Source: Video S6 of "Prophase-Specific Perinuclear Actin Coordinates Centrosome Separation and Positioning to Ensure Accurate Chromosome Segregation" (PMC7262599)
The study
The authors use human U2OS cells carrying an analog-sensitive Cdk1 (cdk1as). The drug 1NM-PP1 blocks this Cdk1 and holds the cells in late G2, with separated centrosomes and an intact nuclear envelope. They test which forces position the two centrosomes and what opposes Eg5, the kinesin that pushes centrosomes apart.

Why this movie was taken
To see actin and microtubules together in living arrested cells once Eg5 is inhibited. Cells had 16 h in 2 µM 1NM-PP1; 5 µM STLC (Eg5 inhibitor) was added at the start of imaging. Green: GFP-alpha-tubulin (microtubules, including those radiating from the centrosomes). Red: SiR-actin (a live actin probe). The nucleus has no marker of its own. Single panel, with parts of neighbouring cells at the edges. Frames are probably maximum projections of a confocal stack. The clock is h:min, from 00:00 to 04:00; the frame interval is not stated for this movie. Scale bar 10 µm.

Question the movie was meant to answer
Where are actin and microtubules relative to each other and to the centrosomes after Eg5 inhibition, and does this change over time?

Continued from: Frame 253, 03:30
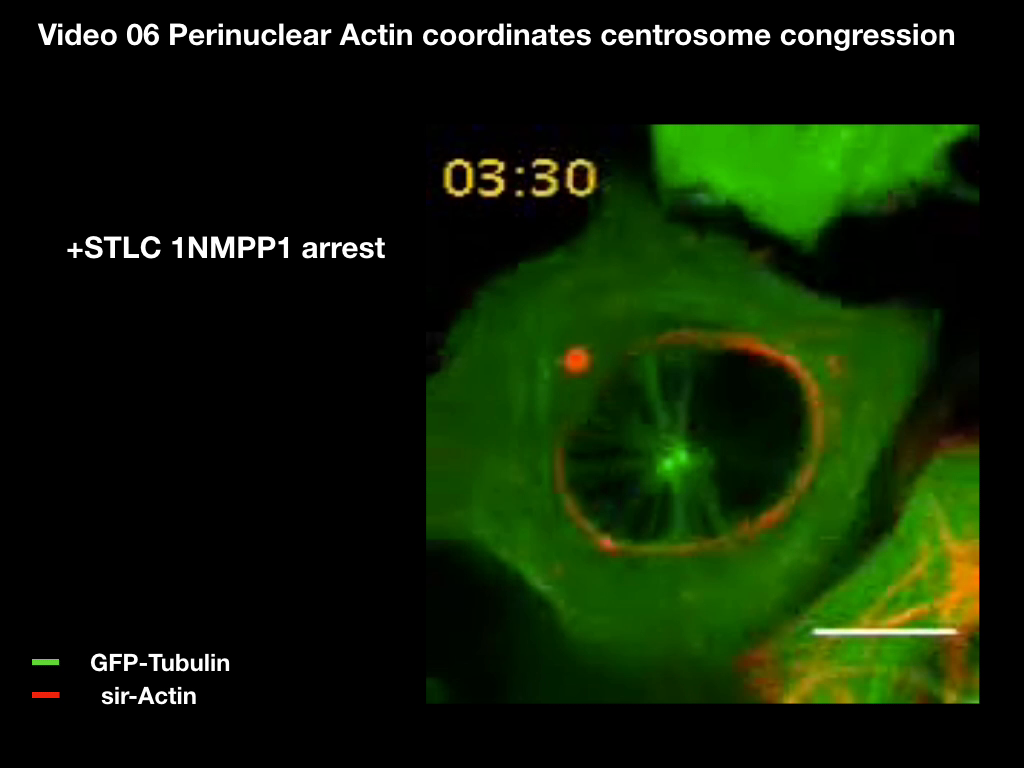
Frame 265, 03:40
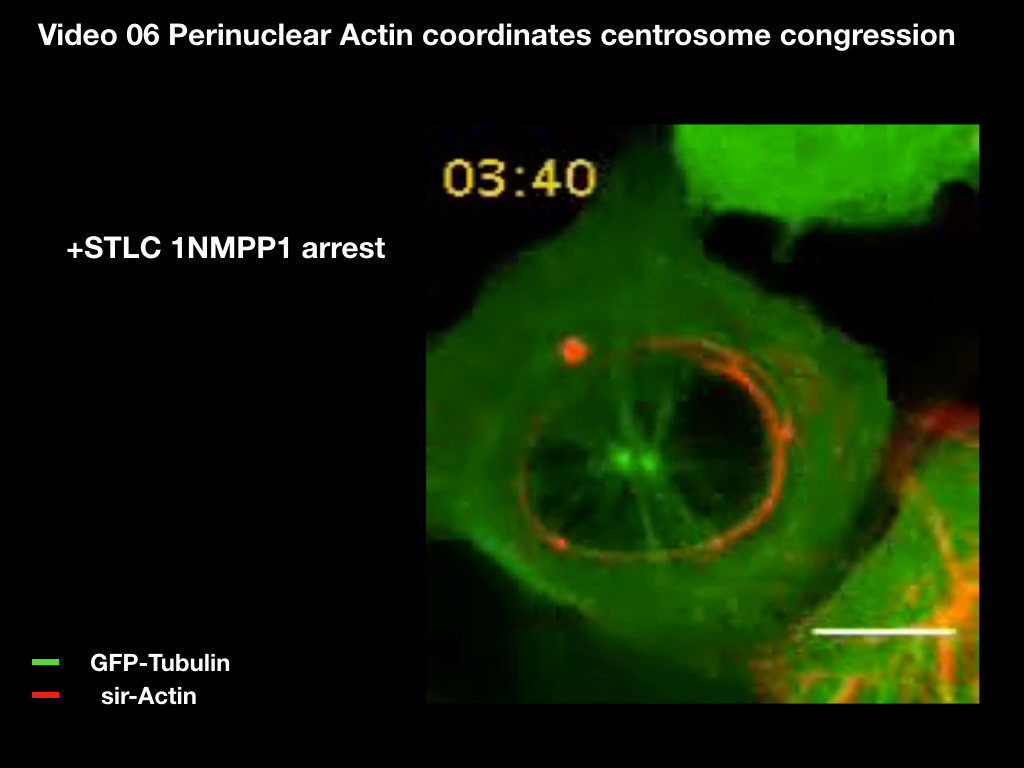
The pair reopens slightly without Eg5 but stays tight, and it now rides with the nucleus instead of sliding over it. The centrosomes go from just over 1 µm apart to about 1.5 and then 1.8 µm, as their axis turns by roughly 45°. The pair and the actin-lined rim both shift about 2.5 µm in the same direction, mostly in the last five minutes, so the asters are probably held to the envelope.

Microtubules concentrate toward the lower rim at 03:35, then form an X by 03:40, with two bundles toward each rim and faint fibres entering the formerly bare half. This balanced layout may help keep the pair in place.

The flank beside the actin-rich shoulder retracts nearly 3 µm and the nucleus moves away from it, suggesting that cell-shape forces move nucleus and asters together. SiR-actin on that shoulder splits into parallel strands, perhaps from envelope wrinkling or remodelling, and a focus brightens on the side rim. No actin joins the centrosomes.

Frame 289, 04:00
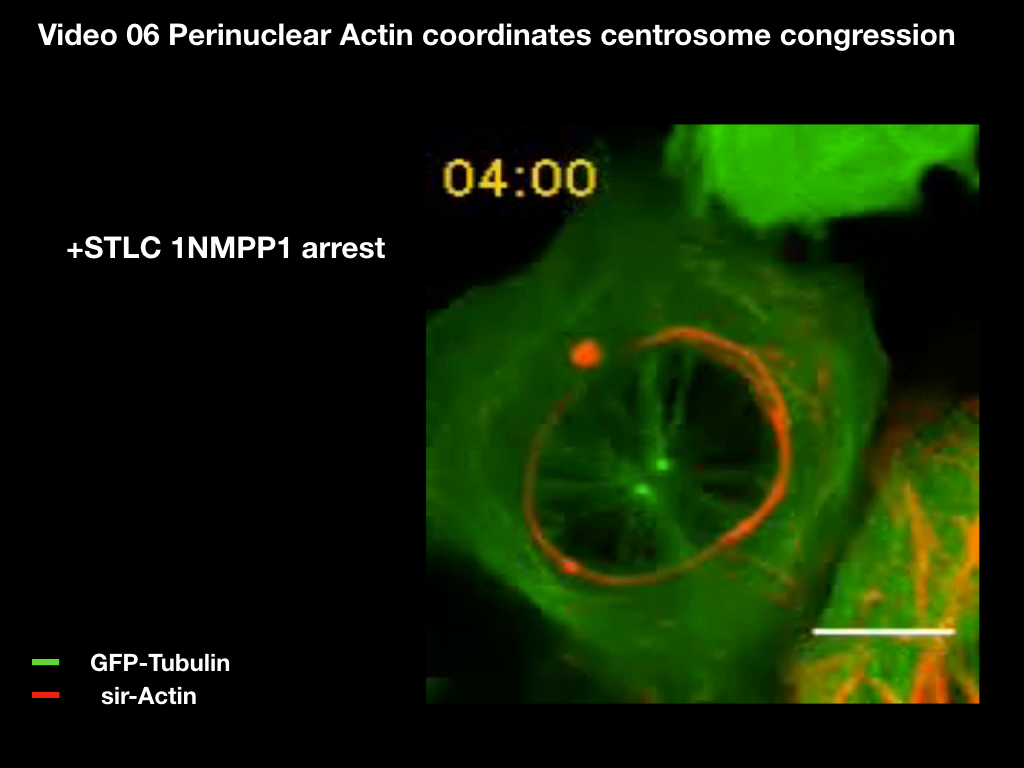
Without Eg5, the centrosomes end the movie as a fluctuating close pair. They tighten from about 1.8 to 1.4 µm, open to roughly 3 µm at 03:50, return to about 1.8 µm by 03:55 and finish near 2.3 µm, their axis turned by nearly 60°. Inward force therefore recurs but never locks them together, though tilt may exaggerate the swings.

The X of bundles gives way to a more radial array, with two bundles toward the upper rim and thin sideways fibres reaching toward actin on both sides. Pulling or pushing on many sides may help keep the pair central, yet it still shifts about 1 µm relative to the nucleus, so my 03:40 idea of firm holding was too strong.

SiR-actin's parallel shoulder strands largely merge as the nucleus becomes rounder and the adjacent flank spreads outward, consistent with a wrinkle relaxing. Actin nearly encircles the nucleus, except near the dense clump, and cytoplasmic strands reappear. Actin still does not join the centrosomes, so any contribution probably comes from the nuclear periphery; dynein remains untested here.

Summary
In this late-G2 U2OS cell, the centrosomes share an intact nuclear envelope, and STLC should remove Eg5's outward push. The remaining forces draw them together but do not hold them there. They start about 5 µm apart, reach 5.5 µm at 00:05, then close at about 0.3 µm/min to a short bar, 1.3 µm, by 00:20. After that they fluctuate: about 3.6 µm at 00:40, 1.3 µm at 01:15, 3.9 µm at 01:45, 1.6 µm at 02:40, 3.7 µm at 03:10, 1.1 µm at 03:30, and finally 2.3 µm. Some swings exceed 2 µm within one five-minute interval, so faster ones may be missed, and tilt may exaggerate them. The pair slides along the envelope at times and rides with the nucleus at others, yet its midpoint stays within about 3 µm of the nuclear centre. Its microtubules switch between one-sided brushes (01:20), opposed bundles (02:40) and a radial array (04:00), so the forces on the asters are probably uneven and changing. Cytoplasmic actin strands largely disappear by 00:25, while perinuclear actin goes from a cable along about half the rim to a nearly complete ring.

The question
The movie answers this partly. It answers location fairly clearly: the asters lie over or under the nucleus, and actin surrounds them along its rim. Microtubules span from the centrosomes toward that rim, with ends near actin at 01:40, 02:40 and 04:00, but projection cannot prove contact. No prominent actin structure joins the centrosomes in any frame. The arrangement does change: clear rim actin covers roughly half of the nuclear outline in the first half hour, about 60% near 02:00 and more than 80% by 04:00, while bundles toward it come and go. The centrosomes finish closing before most of this rim appears, so a complete ring is not needed for the first approach. Actin is not perturbed here and no untreated cell is shown, so one cell cannot show that perinuclear actin drives congression, as the on-screen title proposes, or that STLC causes the actin change.

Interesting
First, tubulin repeatedly divides the nuclear territory into two dark lobes (00:45, 01:20, 02:40). Microtubules may indent the envelope, or the asters may settle in an existing fold. Similar bands cross the nucleus in an asynchronous cell and an STLC-held cell in the companion movies, so this is not peculiar to this cell. I am moderately confident of a groove, less so of its cause. Three-dimensional imaging with a lamin marker, plus nocodazole or LINC disruption, would test both.

Second, the pair repeatedly reopens despite STLC. A second STLC-treated arrested cell, in a companion movie, does the same: it closes from about 14 to 2.5 µm, then wavers between roughly 1.6 and 4 µm. Uneven dynein pulling, microtubule pushing or residual Eg5 activity could explain this; nuclear-pore dynein is known to tether centrosomes to the envelope in G2 (PMC2850381). I am confident of the fluctuations, unsure of the mechanism. Three-dimensional centrosome tracking, with dynein inhibition or dampened microtubule dynamics, would help.

Third, perinuclear actin becomes more complete after cytoplasmic strands fade, though a few return by 04:00. Actin may be redistributed, but the diffuse cytoplasmic SiR-actin signal falls by more than half, which alone makes the rim stand out more. Focus drift or the probe itself could also contribute: jasplakinolide-derived probes such as SiR-actin stabilise filaments (PMC12684325). My confidence is low to moderate. STLC-free controls, a different actin probe, and formin or Arp2/3 inhibition would test this.

